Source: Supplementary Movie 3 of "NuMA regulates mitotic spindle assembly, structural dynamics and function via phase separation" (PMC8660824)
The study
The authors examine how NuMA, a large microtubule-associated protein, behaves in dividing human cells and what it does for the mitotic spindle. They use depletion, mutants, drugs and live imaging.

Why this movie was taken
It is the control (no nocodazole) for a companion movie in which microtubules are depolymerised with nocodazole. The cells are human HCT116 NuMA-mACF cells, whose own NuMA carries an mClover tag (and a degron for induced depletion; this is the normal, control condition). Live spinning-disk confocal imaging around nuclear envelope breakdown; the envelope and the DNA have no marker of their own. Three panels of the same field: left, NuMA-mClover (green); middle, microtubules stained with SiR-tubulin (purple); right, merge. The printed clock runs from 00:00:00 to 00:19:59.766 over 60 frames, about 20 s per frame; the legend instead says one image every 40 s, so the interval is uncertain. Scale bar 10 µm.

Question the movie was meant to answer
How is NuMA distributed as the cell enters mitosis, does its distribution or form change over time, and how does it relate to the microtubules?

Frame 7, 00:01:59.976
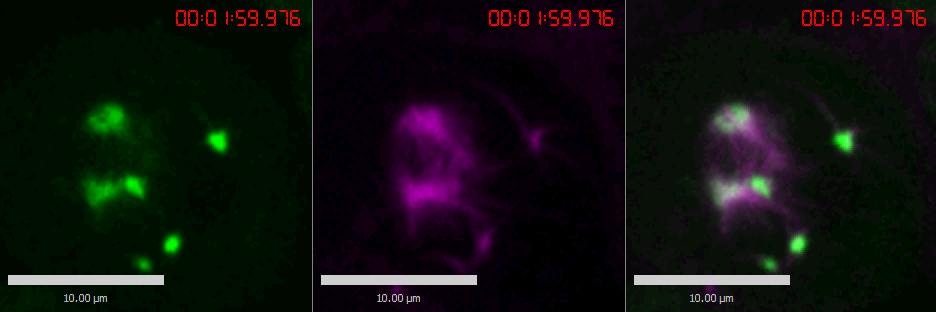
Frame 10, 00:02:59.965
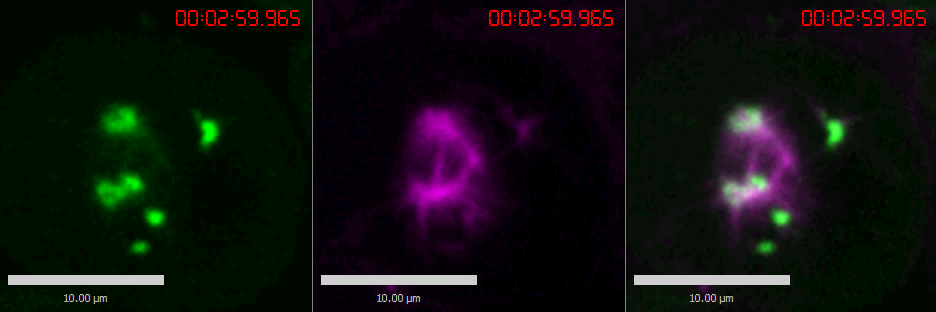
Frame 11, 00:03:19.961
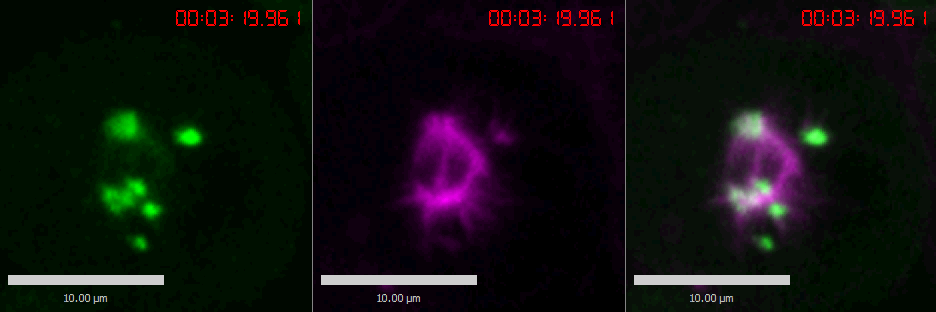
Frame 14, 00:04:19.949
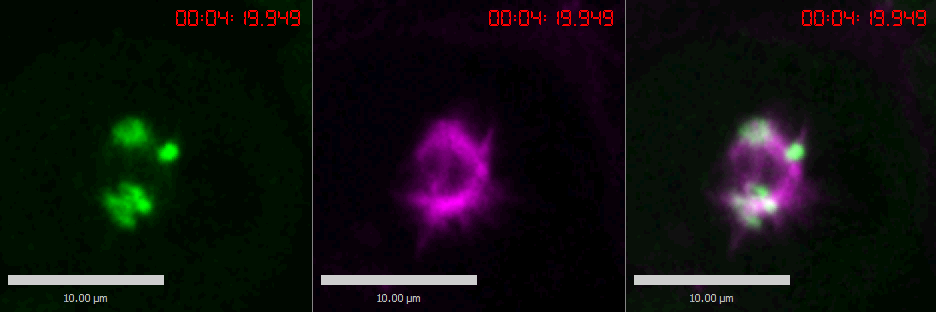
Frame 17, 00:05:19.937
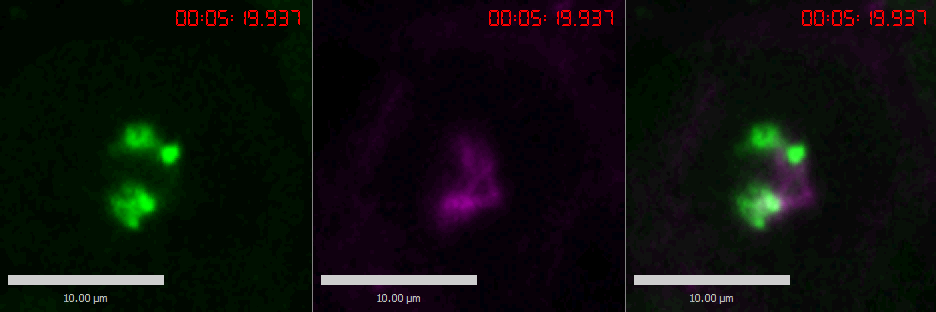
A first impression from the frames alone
Outlying foci creep, then jump, and the far one takes a compact microtubule cluster with it. Seen: each focus drifts slowly, then covers about 1.3 um in one frame interval. A very faint fibre joins the far focus to the spindle flank just before its jump. During the jump its star loses its long arms but tubulin stays with the NuMA. Inference: a new link to the spindle switches on dynein-type hauling of a minus-end cluster. Established reconstitution work supports NuMA with dynein carrying minus ends, but dynein is not labelled here. Absolute speed is uncertain because the clock (20 s) and legend (40 s) disagree.

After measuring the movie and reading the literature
Two NuMA clumps speed up joining the spindle
In one dividing human cell, two of three tracked clumps of the protein NuMA, carrying microtubules, made their fastest move just before joining the spindle, but the movie does not show that a new fibre, or any particular motor, caused it.

What cannot be tested comes first: there is no motor, minus-end, DNA or envelope marker, no motor inhibition, and no second cell filmed at 20 s. The cause of the movement stays open.

As this cell enters mitosis, NuMA gathers at the young poles and in outlying foci that sit on small microtubule stars and end up in the spindle. I tracked three. In two of three, the largest inward step comes late: 1.29 then 0.95 µm per frame toward the spindle edge for the far focus, after never more than 0.35; and 1.23 µm for the nearer focus, after 0.29-0.49 in the preceding sampled frames. The third focus is irregular. Centroid settings change these steps by 0.02 µm at most, and drift is too small. 'Creep' is loose: the far focus also wandered 0.97 and 0.73 µm early, mostly sideways. Tubulin stays with the far NuMA as it moves.

Fig. 2a panels match every second movie frame at 40 s spacing, so a frame is about 20 s and the peak average is about 65 nm/s.

The link idea fares worse. A faint ridge joins the far focus to the spindle in frame 10, about one grey step above before; a stronger older arm was present throughout. The nearer focus was connected for several frames before it jumped. A new link could explain at most one of three.

Nearness to the spindle is a partial fit. Inward step rises as the gap shrinks (Spearman -0.44 to -0.71, frames not independent), but 4 of 7 close intervals show no fast step, and the distance at which the far focus takes off varies from 2.8 to 4.8 µm with the edge threshold. I therefore do not claim a capture distance.

In nocodazole the droplets stay scattered, though single steps reach 1.44 µm per 40 s, so one large step alone is weak evidence. Direction and, in one focus, repetition carry the case. No other opened movie could test the late speed-up; Movie 12 shows only the coarse gathering.

The source paper already reports droplet transport with microtubules and NuMA-dependent aster sorting, and proposes KifC1. The nearest mechanism is reconstituted dynein-dynactin-NuMA hauling of minus ends; dynein clustering at envelope breakdown is established. What remains new is a small timing detail, two foci in one cell.

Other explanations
1. NEW DIRECT LINK SWITCHES ON HAULING (about 10%). For: faint ridge appears in frame 10 before the far jump, 1 of 3 foci. Against: about one grey step; nearer focus connected for at least five sampled frames before its jump; far jump (160 degrees) lies along neither faint link (120-135) nor older arm (234). Test needed: 1-2 s imaging and cutting the link. Not possible here.

2. RELEASE OF A RESTRAINT, e.g. outer arms or chromatin/envelope remnants (about 20%, can combine with transport). For: arms shorten first; tubulin sits 2-5 px outside NuMA in most frames to 10, and centres in 11. Against: offset may be channel lag; no DNA or envelope marker.

3. CONTRACTION of perinuclear actomyosin (about 10%). Against a single collapse: foci accelerate in different intervals (9->10, 10->11). Not testable without actin.

4. OUT-OF-PLANE MOTION as contributor (about 15%). For: tubulin nearly vanishes in frames 5, 17, 28; tracks are 2D and the plane or projection is not stated. Against: far NuMA total is stable at 61859, 62127, 63036 in frames 10-12, though partly saturated.

5. RANDOM STEPS (about 5%). Isolated nocodazole droplets: 161 steps, median 0.55, 95th percentile 1.29, maximum 1.44 µm per 40 s. So a single 1.3 µm step is not outside that range, and the filter excludes big steps: unfiltered matching gave 2-16 matches above 1.2 µm per frame pair, many probably mislinks. What argues against chance is the inward direction and, for the far focus, two in a row.

6. LIQUID FUSION cannot act across a micrometre-scale gap (below 5% for the dash).

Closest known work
PMC8660824 (source, opened in passages): same cell; droplet transport and aster sorting are its own claims. Left over: step sizes and timing only.
PMC11623564 (opened in passages): nearest mechanism. NuMA puncta on minus ends, coalescence with another microtubule, then minus-end transport by dynein-dynactin-NuMA into asters. Differs: purified system.
PMC5706958 (opened in passages): NuMA brings dynein activity to minus ends; cut ends move poleward at consistent speeds, lost without NuMA; cites Rusan et al. 2002 for dynein clustering of microtubules at envelope breakdown. Differs: k-fibre ends, not peripheral NuMA foci.
PMC11812572 (opened in passages): dynein/dynactin/NuMA carries minus ends as cargo; about 1.9 µm/s for dynein runs.
PMC5372001 (review, opened in passages): lists Rusan et al. 2002.
Rusan et al. 2002: not opened; likely the direct cellular precedent, and whether it reports late acceleration is unchecked.
PMC13258745 (abstract opening only): actomyosin contraction, a rival force.

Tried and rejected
Spindle drift as the cause. Centroid error. Duplicate green frame at the jump: none; a dropped frame is unlikely since foci jump in different intervals. Single global collapse: same reason. 'New link' as a general trigger: came out against for the nearer focus. My own first reading, a 2-3 µm capture distance: narrowed, because it depends on the edge threshold and 4 of 7 close intervals show no fast step. First nocodazole linking gave spurious long links, replaced by isolated mutual neighbours, which in turn under-samples large steps. 40 s interval for this file: rejected by Fig. 2a matching.

